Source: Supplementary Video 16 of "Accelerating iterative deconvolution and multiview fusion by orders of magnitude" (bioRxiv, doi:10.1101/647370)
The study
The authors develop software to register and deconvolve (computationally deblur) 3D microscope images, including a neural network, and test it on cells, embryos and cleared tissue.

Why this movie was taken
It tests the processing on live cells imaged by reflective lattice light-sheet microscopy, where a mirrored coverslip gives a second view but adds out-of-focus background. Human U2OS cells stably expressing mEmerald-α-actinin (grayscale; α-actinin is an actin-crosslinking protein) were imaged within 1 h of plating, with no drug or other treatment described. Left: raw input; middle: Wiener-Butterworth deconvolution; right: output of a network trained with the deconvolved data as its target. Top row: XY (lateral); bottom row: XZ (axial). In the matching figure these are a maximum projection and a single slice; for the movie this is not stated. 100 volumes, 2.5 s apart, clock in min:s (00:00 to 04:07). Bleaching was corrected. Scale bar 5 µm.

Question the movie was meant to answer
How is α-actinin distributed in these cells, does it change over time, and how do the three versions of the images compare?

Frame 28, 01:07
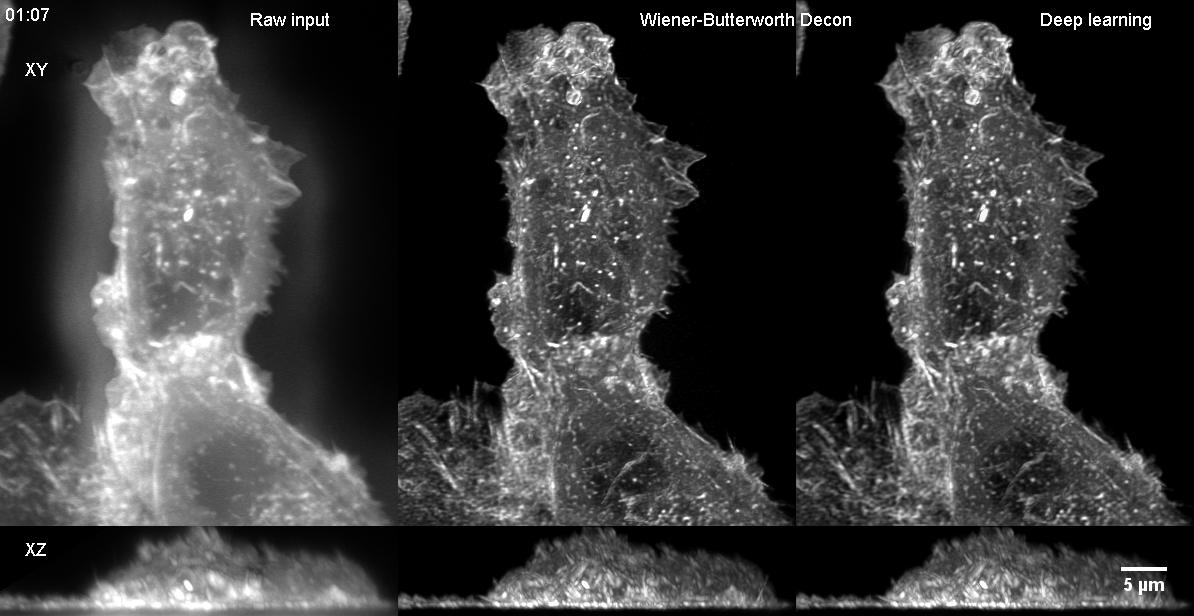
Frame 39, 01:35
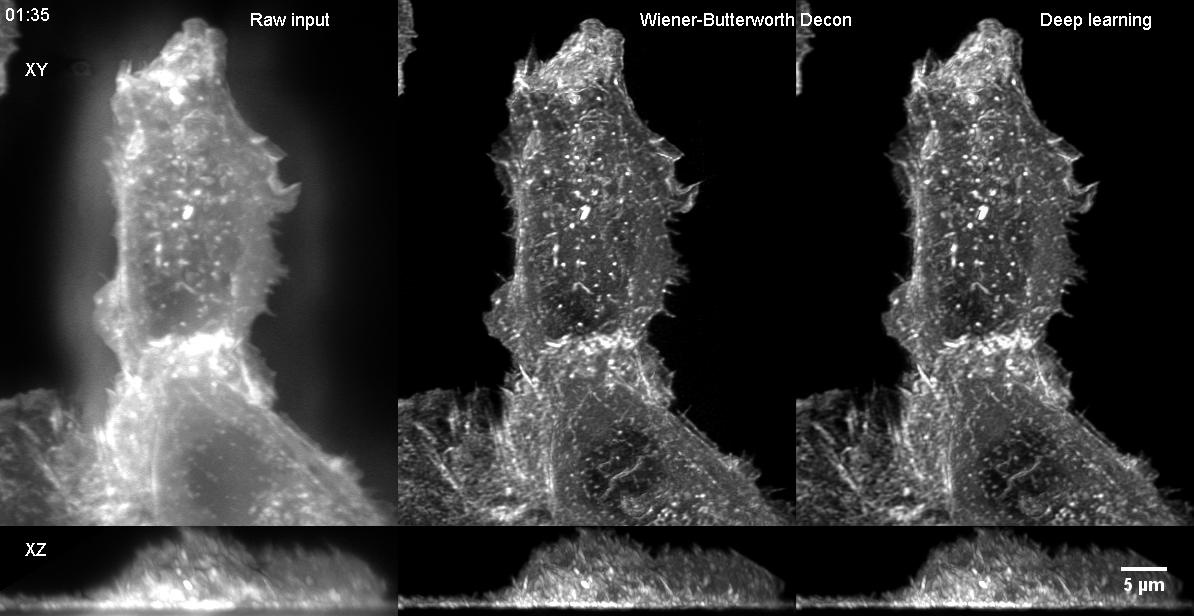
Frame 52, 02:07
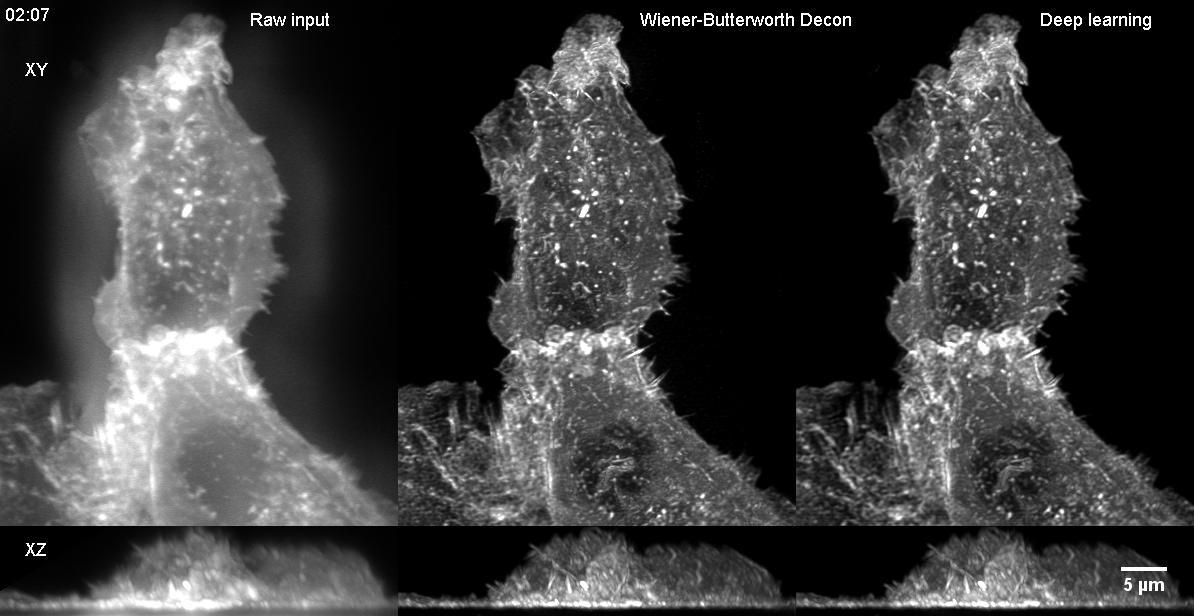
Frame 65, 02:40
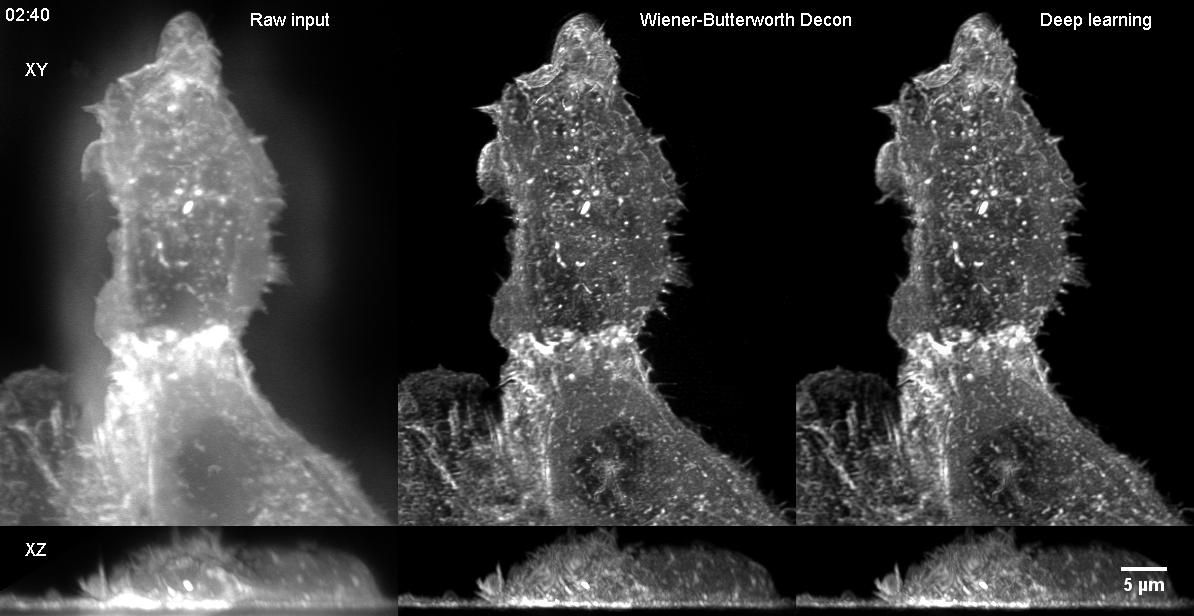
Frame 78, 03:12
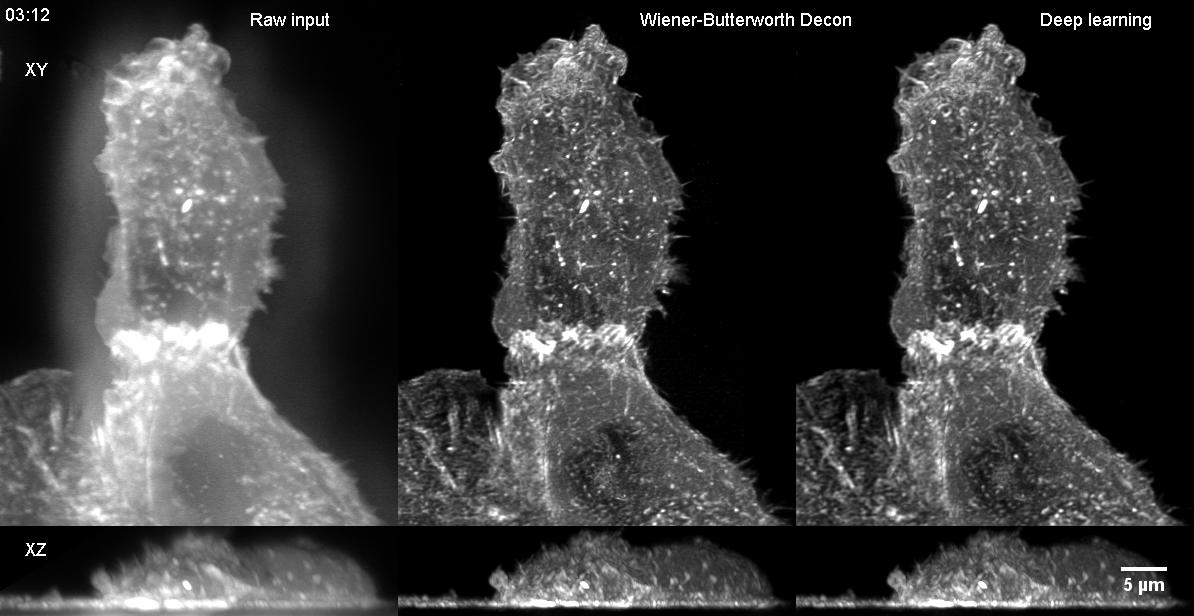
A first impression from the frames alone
The α-actinin hot spot seems to pass across the waist from the free side to the flat-sheet side. Frames: the bundle at the concave edge is bright from about 01:02 to 01:45 and is largely gone by about 02:27. The row strengthens from about 01:10 and peaks near 03:12. Its half near the concave edge fades first, its other half later, and the brightest patch beside the flat sheet stands out from about 03:37. The raw view shows this order. Inference: this could be a slow travelling zone of actin assembly or adhesion, or tension handed from one attachment to the next, rather than three unrelated events. The flat-sheet side was already fairly bright before 02:00, so a true relay is unproven.

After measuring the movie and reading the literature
Staggered α-actinin patches, not one travelling spot
In one movie of one waist between what look like two touching human cells, patches of the actin-crosslinking protein α-actinin lit up at fixed places in a rough order over about 75 seconds, but part of the flat-sheet side began to brighten before them, so a hand-over across the waist is not supported.

This is one sequence at one waist, in a single-colour movie. Whether molecules move, whether tension is handed on, and whether the patches are adhesions could not be tested. There is no second event, and one attempted check, the onset order in the basal XZ layer, came out against an ordered row (r=0.03).

The movie shows two broad bodies, probably two cells, joined at a waist beside a flat sheet. The first reader saw α-actinin brightness begin in a bundle on the concave side, enter a row across the waist and end beside the sheet.

Much of the description holds. The bundle box peaks at 01:35 and is near its starting level by 02:27; the row thirds peak between 03:05 and 03:20; a patch beside the sheet brightens late. Row onsets run from about frame 29 to 60-64 towards the sheet, with 4 of 5 adjacent steps in order in raw and 3 of 5 in each processed panel. Dividing by a nearly constant control leaves this unchanged. The panels share one recording and are not repeats.

The relay is not supported. The upper flat-sheet neck reaches half-maximum at frame 21-22 in all three panels, before all six row sites, and its lag against the left row has the wrong sign. Yet only this one of three neck sites is clearly early: the neck edge comes last in the processed panels, and results vary with threshold. An early rise and a late second rise would explain both, so a relay keeps about 12%.

The row pattern does not slide, at least up to about 3 µm/min. A faster spot lay outside that search, although kymographs show lasting stationary stripes. The focus nearest the concave edge persists to the end. The bundle's loss is partly retraction of the free edge: following the edge, its brightest ridge falls only 6-13%.

Row brightness follows the basal layer well in two of three parts, but also higher layers in places, and the bundle matched no layer. Both views are maximum projections, so heights stay uncertain. Fixed-place ruffling and attachment at the boundary, in cells plated within the hour, is the simplest account; its cause is inferred.

What remains is the staggered onset inside the row. Block permutation gave p=0.017, but the range was chosen after the whole row had shown no order. In U2-OS, α-actinin gathering at new adhesions is known, and ventral actin waves are slower and away from edges. The source figures showing this recording follow a different edge. I rate this low: real local changes, unsupported relay.

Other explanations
1. End-to-end relay or tension hand-off (first reader). For: bundle, then row, mostly in order; positive level lags bundle->rowR +27 raw/+36 WB, rowR->rowM +8/+4, rowM->rowL +5/+6; neckEdge last at half-max in WB and DL. Against: upper neck f21-22 in 3 of 3 panels; 0.3-threshold neck edge f19-23; lag to upper neck -22; neckUp->neckEdge -3/-4. Tension untested. About 12%.
2. Recruitment spreading within the row only. For: r=-0.86; three panels; individual WB foci on the right peak at f36-61 (x188-215) and most left positions at f68-81, so peaks are partly ordered too. Against: 1 event; post hoc range; few steps (about f29, 47, 60); whole-row r=0.07-0.10; basal XZ r=0.03; derivative lags rowR->rowM +19 raw/-2 WB and rowM->rowL -3/-2. About 15%; can coexist with the best explanation.
3. Ventral adhesive F-actin wave. For: same cell line, minutes long. Against: 1.61±1.06 µm/min against about 8, and defined as independent of the cell edge. No F-actin or integrin channel. About 5%.
4. Overlap or folding in the maximum projection. For: both panels are projections; tall structures present; rowR follows higher layers too. Against: basal match in 2 of 3 row parts. About 20% as main cause of the row.
5. Display, bleaching-correction or network artefact. Against: onsets agree across panels and control is near-flat. Raw saturation distorts peaks. Under 5% for onsets. The panels share one recording, so they are not independent repeats.

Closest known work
Nearest: PMC3978067 (opened, passages): α-actinin in U2-OS lamellipodia, flowing rearward and gathering at most new adhesions within 10 min of paxillin. Same: protein, cell line, transient local α-actinin. Differs: leading edges, no waist, no lateral order in the passages read. 
PMC3206032 (opened, passages): adhesive F-actin waves in U2OS. Same: ventral staggered recruitment over minutes; integrin speckles stay stationary. Differs: slower, away from the edge, F-actin, integrin and adhesion proteins; α-actinin appeared only in a reference in the passages read.
PMC10173786 (opened, passages): lamellipodia-like protrusions at epithelial junctions. Differs: MDCK, no α-actinin in the passages read.
PMC7380942 and PMC5682293: search abstracts only.
What is left as new: only the lateral order of onset along one waist, seen once.

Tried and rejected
Whole-path kymograph: ordered for part of its length, broken at the flat-sheet side, where the fixed path crosses a moving edge. Whole-row onset regression: no order, r=0.10 raw and 0.07 WB, as a ruffle at x<130 is bright from frame 1; restricting to x 132-228 gave r=-0.86, hence post hoc. Block permutation: 5 blocks allow only 120 orders, so p=0.017 is near its floor. Derivative lags disagreed between raw and WB, and some hit the ±40 f limit (bundle->rowR +9 raw/-40 WB; left row->upper neck +40/-22), so no lag is claimed from them. Basal XZ onset gave no order. Tracking the edge spike as a real motion control failed (noisy); the synthetic drift was used, and it tests only slow motion. Neck onsets depend on threshold, baseline and panel. A check ended in an error only on the control divided by itself. No tool calls remained for a faster-motion search.

